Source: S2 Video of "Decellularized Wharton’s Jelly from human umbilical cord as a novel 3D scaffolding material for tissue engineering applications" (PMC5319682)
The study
The authors remove the cells from Wharton's jelly, the connective tissue around the cord vessels, characterize the remaining matrix, and test it as a scaffold for mesenchymal stem cells in culture and in a mouse skull defect.

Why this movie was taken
DWJM is three-dimensional, so human Wharton's jelly mesenchymal stem cells (WJMSCs) seeded on it were imaged in several focal planes. Cells were labeled with CellVue Burgundy (CY5 channel) and matrix with Alexa Fluor 488 anti-fibronectin (GFP channel). Inverted epifluorescence microscope, 10X objective. Three columns: planes Z-1, Z0 and Z+1, presumably left to right. Top row: fluorescence, captioned labeled WJMSCs on labeled DWJM, but greyscale here, so which label gives a given signal is unsure. Bottom row: bright field. The full acquisition covered 225 µm in 37.5 µm steps. Methods give 15 min intervals over 18 h for live imaging; no clock is visible. Caption scale bar 100 µm, not evident in the frames seen.

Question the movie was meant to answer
Where are the cells relative to the matrix at different depths, and what do they do over time?

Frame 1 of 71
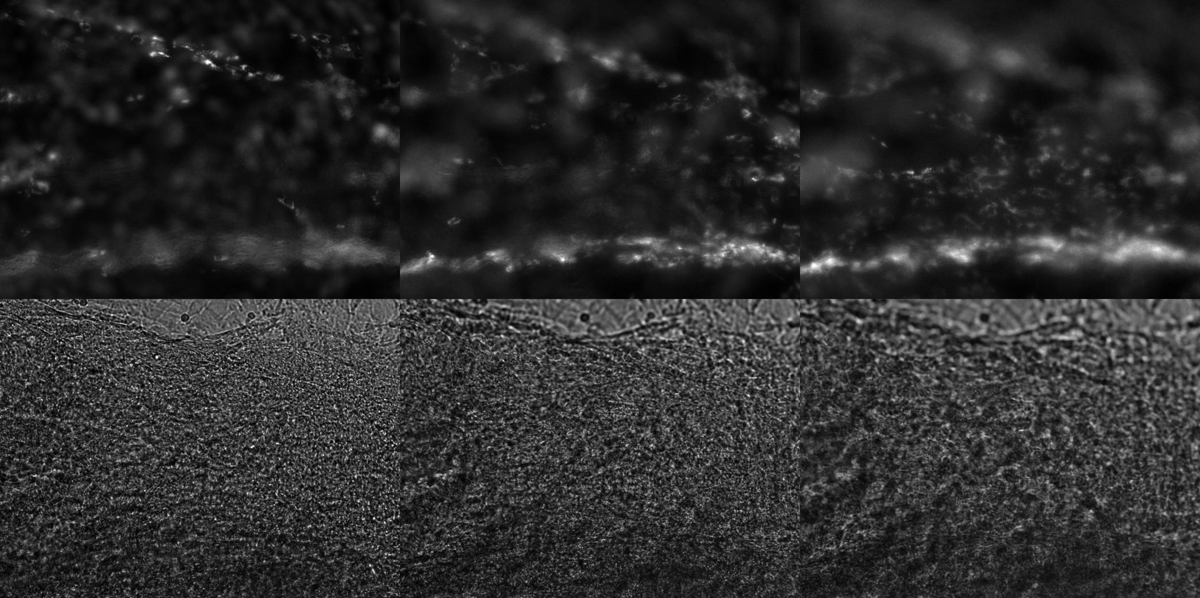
The system is a connective-tissue scaffold stripped of its own cells and reseeded with stromal cells of the kind that once lived in it. Wharton's jelly is known to be a collagen network filled with hyaluronan and proteoglycans, with fibronectin among its adhesive proteins. In other matrices, mesenchymal stem cells grip such ligands through integrins, spread, pull on fibres and crawl, so the experiment asks whether WJMSCs stay on the surface, enter the matrix or rearrange within it.

At the start, the scaffold is a dense, uneven solid: bright field shows tightly packed fibrous texture ending at a folded border against clearer space. Labelled material is already spread through several depths. Small irregular and curled bodies sharpen in the interior at Z+1, while a string of bright points along an oblique ridge is sharpest at Z-1. The bodies are probably attached WJMSCs, whose membrane dye often looks patchy, but fibronectin-rich fragments could look similar. A continuous band along the other side, most sharply resolved at Z0, may be a fibronectin-rich fold or edge lined with cells; its brightness could also reflect thickness. Diffuse glow is light from other depths, so it cannot place cells. One frame cannot show migration or viability.

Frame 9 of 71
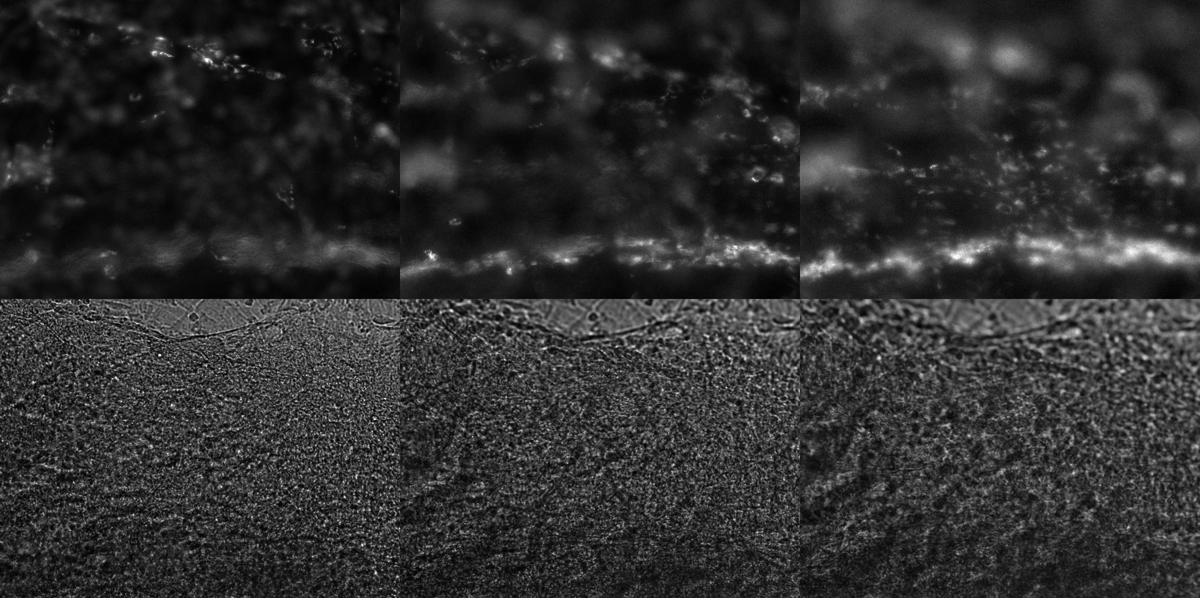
The small labelled bodies inside the matrix are changing shape and place individually while the scaffold around them holds its form to about 1%, which favours living WJMSCs over fixed fibronectin fragments. At Z+1 the scattered interior bodies repeatedly curl, shorten and shift between frames, with no shared direction. At Z-1 a slender oblique streak near the continuous band becomes forked, then more looped, and a beaded body beside two larger rings moves outward by about twice its own length. At Z0 a small oval ring near the opposite end of the band slowly tilts in place. In the companion movie the dye appears alone, as speckles circling a dark centre in cells that bright field shows to be spread, so a ring probably marks dye gathered around a nucleus and does not show that the cell is round.

Probably the cells are extending and retracting actin-driven protrusions and testing integrin grips, most of them with little net travel over about two hours (if frames are 15 minutes apart). Some bodies may instead be tilting or moving through focus. Nothing yet shows directed invasion or matrix contraction.

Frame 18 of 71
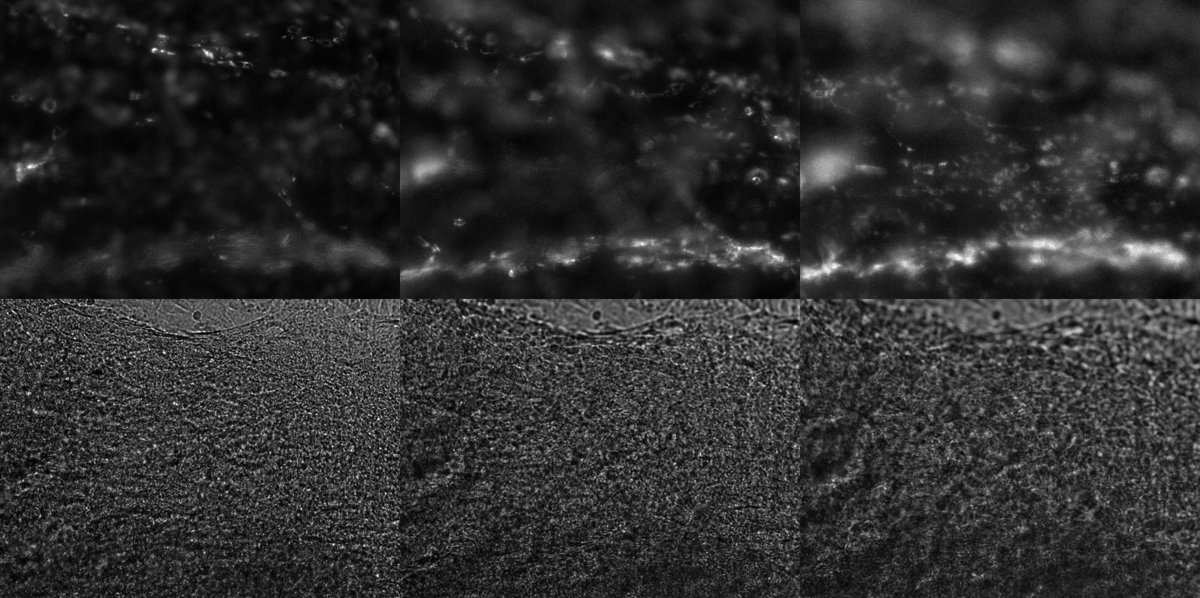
Some WJMSCs now appear to be elongating along or through the matrix. At Z-1, the looped body near the continuous band draws out into a thin oblique line. At Z0, a process in the same region becomes clearer from about frame 15 and seems to meet the band by frame 17, though overlap in projection could mimic contact. At the other end of the band, a compact body sitting on it sends out a branched, looped arm between frames 13 and 18, lifting clear of the band. Nearby, a diffuse cluster condenses into a bright, elongated body with a slender extension at Z-1, and its glow strengthens at Z0. Probably these cells are polarizing, with actin-driven protrusions held by integrin grips, although movement into focus could contribute.

The beaded body at Z-1 reaches the edge of the field at about frame 13 and then, if it is the same cell, turns back inward, as a crawling cell can. The rings at Z0 keep their outlines, so behaviour is not synchronous.

The scaffold is starting to change shape: since the first frame it has widened about 3-4% across the band and shortened about 2% along it. Cell pulling could do this, but so could relaxation of the soft matrix.

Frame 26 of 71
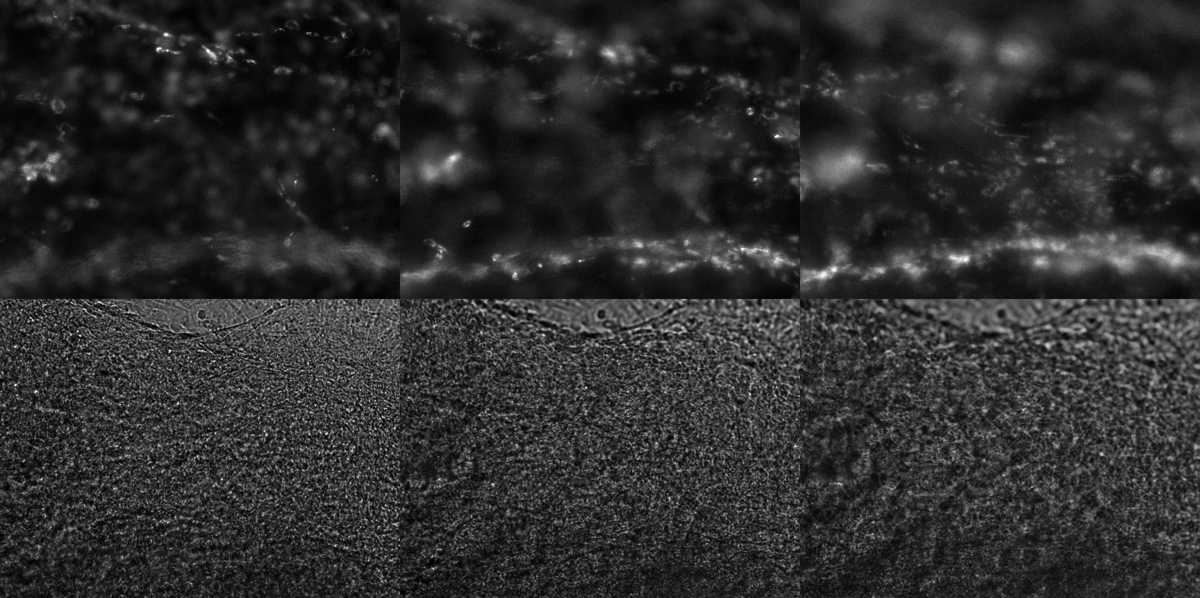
The WJMSCs keep remodelling locally without a shared direction of migration, and elongation looks reversible in some of them. At Z-1, the bright elongated body on the side opposite the thin oblique process breaks up, mainly from frame 23, into a broader, lacy group of points and small loops. This could be one cell retracting its extension and spreading ruffled protrusions, or several clustered cells separating. At Z0, the glow beneath it sharpens into a compact streak, so the group probably spans both depths. The body that turned back from the field edge crawls inward at Z-1, stretched with a beaded tail behind it, by about twice its own length.

The oblique process persists at Z-1, but its Z0 portion shortens and fades by frame 26, so its apparent contact with the band is not clearly stable. The small interior bodies at Z+1 rearrange in place.

The scaffold deforms with a direction: it is now about 5% wider across the band and 3% shorter along it than at the start, in all three planes. Drift or a focus change would not stretch one axis while shortening the other, so the matrix itself is being reshaped. Aligned cell traction is possible, as is passive relaxation.

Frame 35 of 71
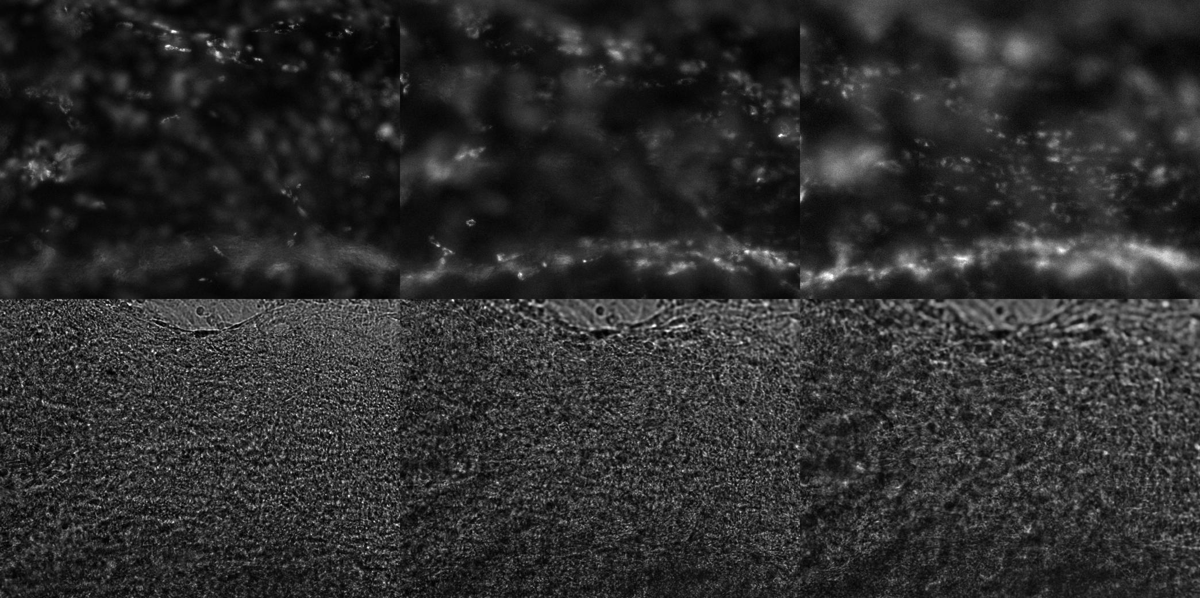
The WJMSCs are still reshaping locally, and the group at Z-1 on the side opposite the oblique process continues to loosen. Its bright points dim and spread into a lacy patch, while the compact streak beneath it at Z0 weakens and breaks up. Probably membrane is spreading into thin protrusions or clustered cells are separating; drift out of focus could add to the dimming. The small ring beside the band keeps its dark centre at Z0, while the crawling body at Z-1 folds into a hook and advances only slowly, so cells differ in pace.

The oblique process becomes more beaded at Z-1, yet its Z0 portion reappears as a faint beaded line reaching toward the band. Its earlier fading therefore need not have been retraction; the process may be tilting between planes.

The scaffold keeps stretching, to about 7% wider across the band and 4% shorter along it, and the whole piece slides sideways. The band moves with it, and the ridge draws away from the band. Aligned cells pulling lengthwise could shorten the matrix and make it bulge crosswise; mesenchymal stem cells do contract collagen gels [PMC6629071]. Relaxation or swelling of the matrix could contribute, because its area in the image has not shrunk.

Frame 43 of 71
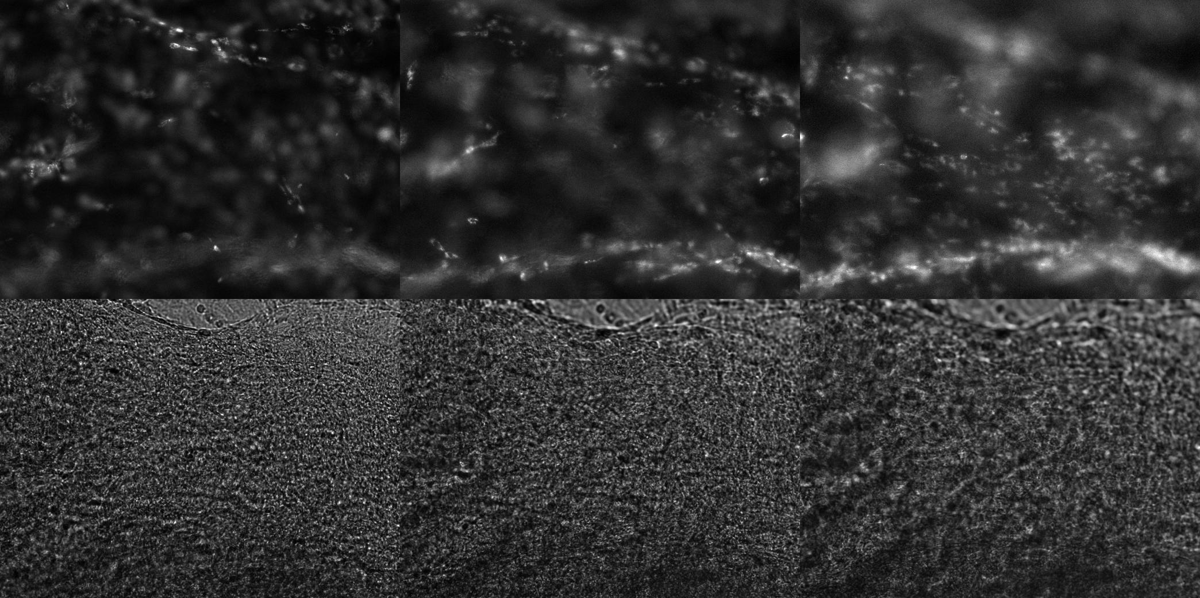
The WJMSC group opposite the oblique process is polarizing again, this time mainly at Z0. Its weakened streak lengthens from about frame 38 and by frame 43 has a slender, forked tip, while the lacy patch above it at Z-1 thins and becomes more linear. Probably a cell is sending an actin-driven protrusion along a fibre, with integrin grips holding the tip; tilting into focus could add to the effect. A refractile structure at the same place in bright field sharpens too, supporting a real body there.

The crawling body at Z-1 speeds up, rounding to a bright spot and then stretching again as it passes the place of a larger, out-of-focus ring. Since turning back at about frame 13 it has travelled roughly five of its own lengths, against the sideways slide of the scaffold, so at least one labelled cell migrates and is not simply carried.

Elsewhere behaviour differs. The oblique process stays as short beaded loops at Z-1 and as separate beads running toward the band at Z0, so a continuous contact remains unproven. The small ring near the band keeps its form. The scaffold is now about 8% wider across the band and 5% shorter along it, while its border and the nearby particle keep their spacing.

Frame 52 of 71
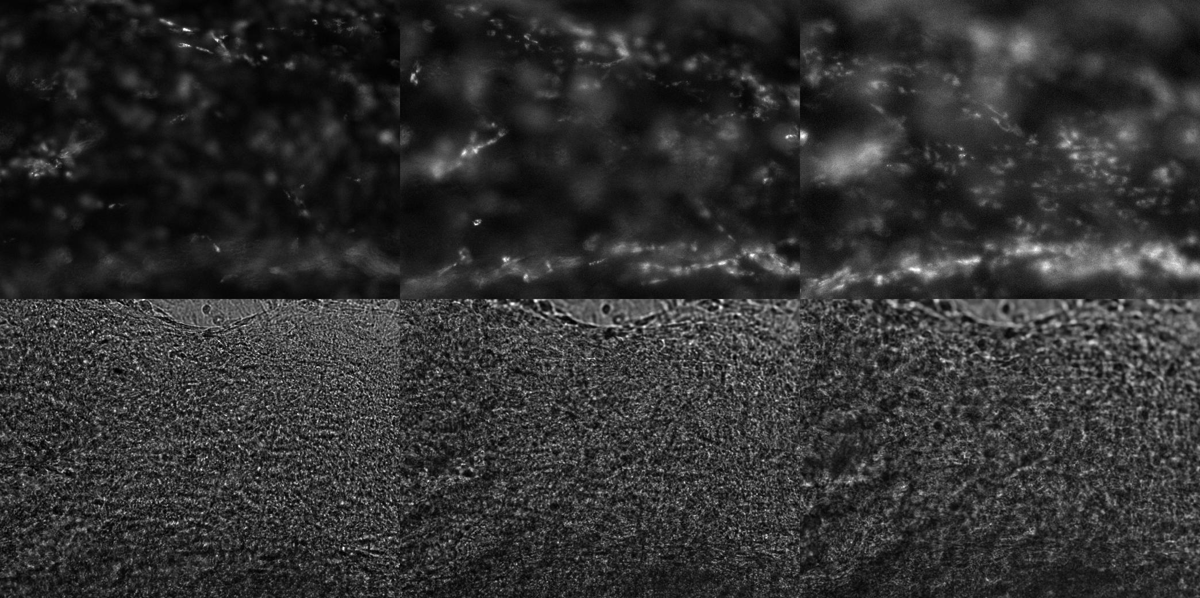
The WJMSCs continue to polarize one at a time, and elongation now also appears deeper in the stack. At Z+1, a loose group of interior bodies draws together and then, by frames 51-52, becomes a slender, tapered outline. This is probably a cell extending along a matrix fibre, although neighbouring cells aligning or tilting into focus could look similar. At Z0, the cell with the forked tip keeps its extension, which becomes more solid and beaded, while the patch above it at Z-1 spreads into fine branches. Persistence over about two hours (if frames are 15 minutes apart) favours a held protrusion over brief probing.

Beside the band, the branched cell gives up its outward arm and by frame 52 has a thin tail lying along the band, so it seems to have changed its direction of grip. The small ring keeps its dark centre, and the crawling body at Z-1 slows almost to a stop. The beads from the oblique process toward the band at Z0 barely change.

The matrix keeps widening across the band, to about 10%, but its shortening along the band has levelled off near 5%. The strain along the fibres may be reaching a balance between pull and stiffness; that is a guess, because no force is measured.

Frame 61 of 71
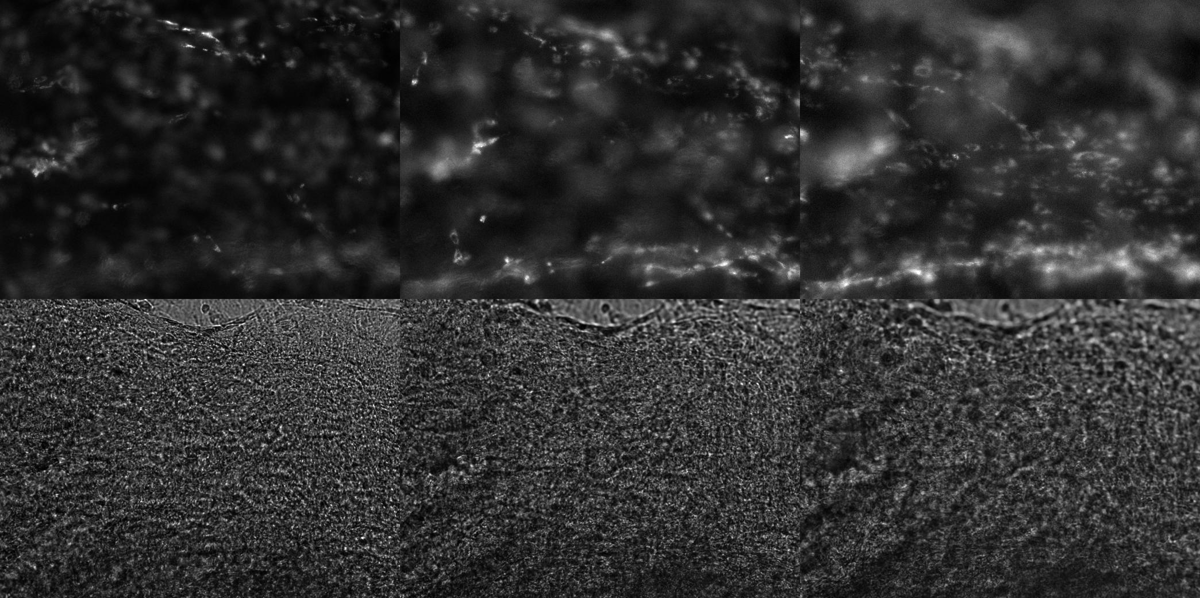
The WJMSCs are still lengthening and shortening independently, now in opposite senses at different depths. At Z+1, the tapered outline thins into a longer beaded line that, from about frame 58, reaches the interior group, whose points become flattened loops. This could be one cell stretching a thin process along a fibre or several cells lining up; projection could mimic their contact.

At Z0, the cell with the forked tip opens into a V, with two bright lobes at its base by about frame 56, and by frame 61 its long arm has drawn into a shorter, brighter body. Its adhesions at the front probably released while actomyosin pulled the process back, so the protrusion I called held proved temporary, although tilt could contribute.

Beside the band, the cell with the tail lifts off from about frame 55 and by frame 61 stands away as an upright strand of two loops joined by a thin neck. The small ring nearby loses its dark centre between frames 54 and 61 and condenses to a bright, compact spot. That is probably one cell shrinking around its nucleus, as in detachment or death, or a ring turned edge-on. The scaffold's change is now slow, at about 11% wider and 5% shorter than at the start, so these are mostly cell-shape changes.

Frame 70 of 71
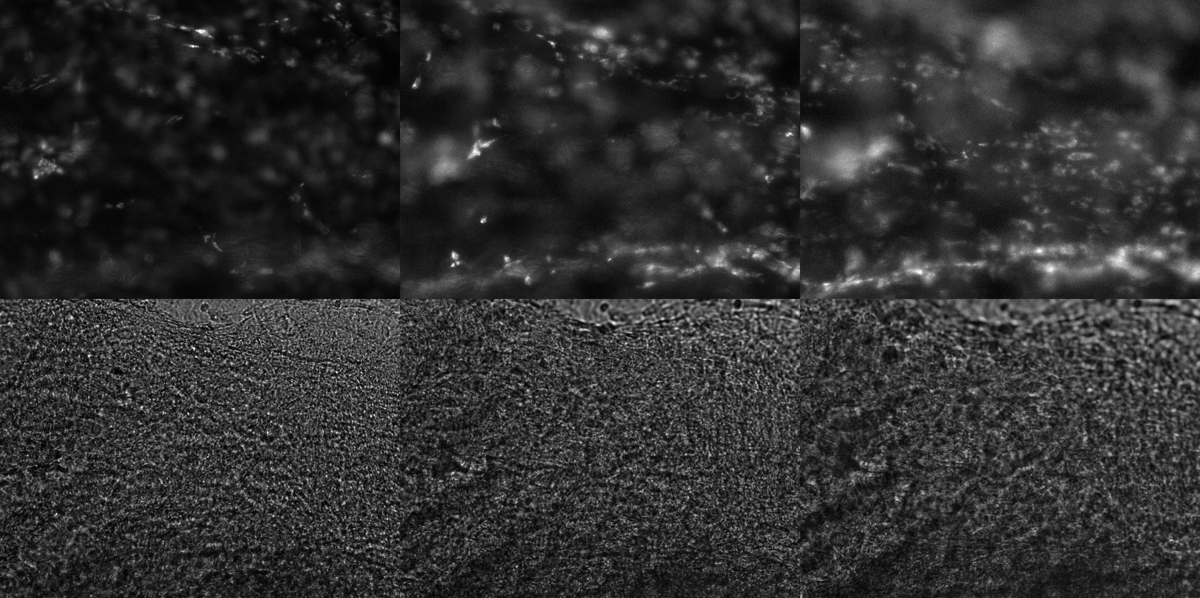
Several WJMSCs now pull in their processes, so shortening outweighs the lengthening seen earlier. Beside the band at Z0, the upright, looped strand persists to frame 65 and then collapses within a single interval, by frame 66, into a bright, compact body that settles toward its base. The labelled signal there stays nearly constant while it condenses, and its blurred image at Z+1 shortens in step, so the same membrane has probably been gathered up and not simply tilted out of focus. Release of the far adhesions followed by actomyosin contraction fits; rounding for division or death could look the same. By frame 70 two bright lobes remain side by side, but the strand already had two loops, so they do not show a division.

At Z+1, the beaded line loses its far end by about frame 65 and leaves a short streak, so its reach to the interior group was temporary. Within that group, flattened loops resolve into a clearer oval, probably dye around one nucleus. The cell with the forked tip at Z0 briefly lengthens, then ends compact and branched, still probing in place, while the small condensed spot does not respread.

The scaffold widens only slightly more across the band, to about 12%, and hardly changes along it.

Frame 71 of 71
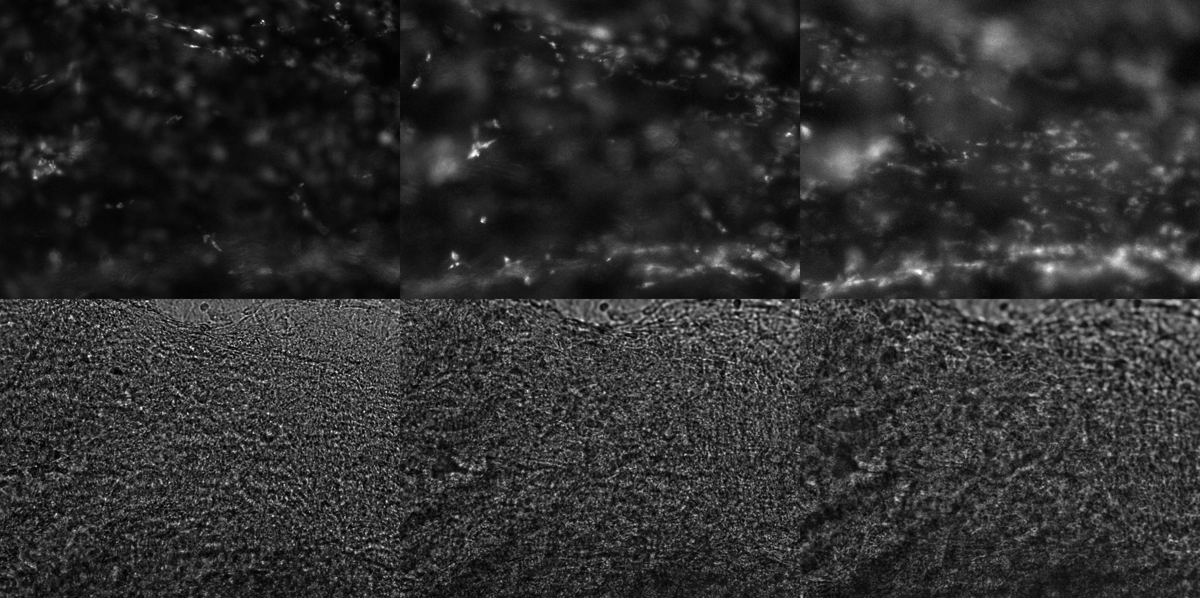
The WJMSCs did not visibly change over this last interval. At Z0, the cell with the forked tip stays compact and branched, the small spot near the band stays condensed, and the bodies along the band hold their places. The scaffold border and its particle are also almost unchanged, so the retracted shapes persist for at least one more frame. That is too short to tell a stable state from a pause between protrusions.

If frames are 15 minutes apart, 71 frames span about 17.5 hours, as the clock of the 71-frame companion movie does. Over that time labelled bodies at all three depths repeatedly change shape, most with little net travel and one crawling several of its own lengths, which probably reflects cycles of actin-driven protrusion, adhesion and actomyosin retraction. The matrix around them ends about 10-14% wider across the band and 5% shorter along it. Because the labels are merged in greyscale and no cell-free scaffold is shown, the movie does not establish how deeply cells invaded, or that they caused this deformation.

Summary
Wharton's jelly matrix is a soft scaffold that keeps collagen and fibronectin after decellularization [PMC7118204]. In other matrices, mesenchymal stem cells grip such ligands through integrins, extend actin-driven protrusions and retract them by actomyosin contraction. Probable WJMSCs here behave in that way, individually, inside a matrix that itself changes shape. Times assume 15-minute intervals.

At 0 h (frame 1), labelled bodies already occupy all three planes. By about 4 h (frame 18), some elongate, and one cell grows a branched arm off the band. From about 3 to 10.5 h (frames 13-43), one body at Z-1 crawls roughly five of its own lengths. At about 10.5 h (frame 43), a cell at Z0 extends a slender, forked tip, which it later draws back (15 h, frame 61). A beaded line at Z+1 reaches the interior group, then shortens by about 16 h (frame 65). An upright strand beside the band collapses within one interval at about 16 h (frames 65-66).

Meanwhile the scaffold widens about 10-14% across the fluorescent band and shortens about 5% along it, the shortening mostly before frame 43, and the whole piece slides sideways. Opposite changes along two axes, seen in all planes, cannot be drift or focus. Cell traction is a plausible cause but is not tested.

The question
The movie answers this partly. Different bodies sharpen at different depths: the oblique ridge at Z-1, rings and the forked cell at Z0, and the scattered interior group at Z+1 (frames 1, 18 and 43). This supports cells distributed through depth and along fluorescent structures. Over time they reshape, extend and retract without shared migration (frames 18, 43, 61 and 71); most travel little relative to the matrix, but at least one crawls.

Cell position relative to matrix stays uncertain, because greyscale merges the two labels, epifluorescence carries glow between planes, and tilt can mimic movement. The companion movie, with the channels apart, helps: the cell dye forms speckles around a dark nucleus while most matrix label is diffuse, so speckled rings here are probably cell centres. Matrix label also marks some strands among cells there, so bright strands stay ambiguous. Cells are already distributed at frame 1, so the movie does not show how they got there, or whether they invaded.

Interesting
First, the matrix lengthens on one axis and shortens on the other while its area in the image rises slightly (frames 1 to 71). Collagen fibres in this matrix mainly run in one orientation [PMC7118204], so cells aligned with them may pull lengthwise and make the matrix bulge; in the companion movie the scaffold visibly retreats across the dish. Swelling or relaxation could contribute. Confidence is high in the deformation, low to moderate on cause; a cell-free scaffold, embedded beads and blebbistatin would test it.

Second, a small ring near the band keeps its dark centre until about frame 54, then condenses to a bright spot that never respreads. It could be a detaching or dying cell, or a ring turned edge-on. Confidence is high that it condenses, low on cause; a viability dye and a nuclear marker would test this, and would also show whether the strand collapse at frame 66 was retraction, division or death.

Third, interior bodies at Z+1 lie increasingly parallel to the band (frames 1, 61 and 71), although some alignment is present by frame 5. The matrix widens across the band, which would passively turn bodies away from it, so active alignment along fibres is more likely. Confidence is low to moderate; confocal tracking with collagen second-harmonic imaging would test it.

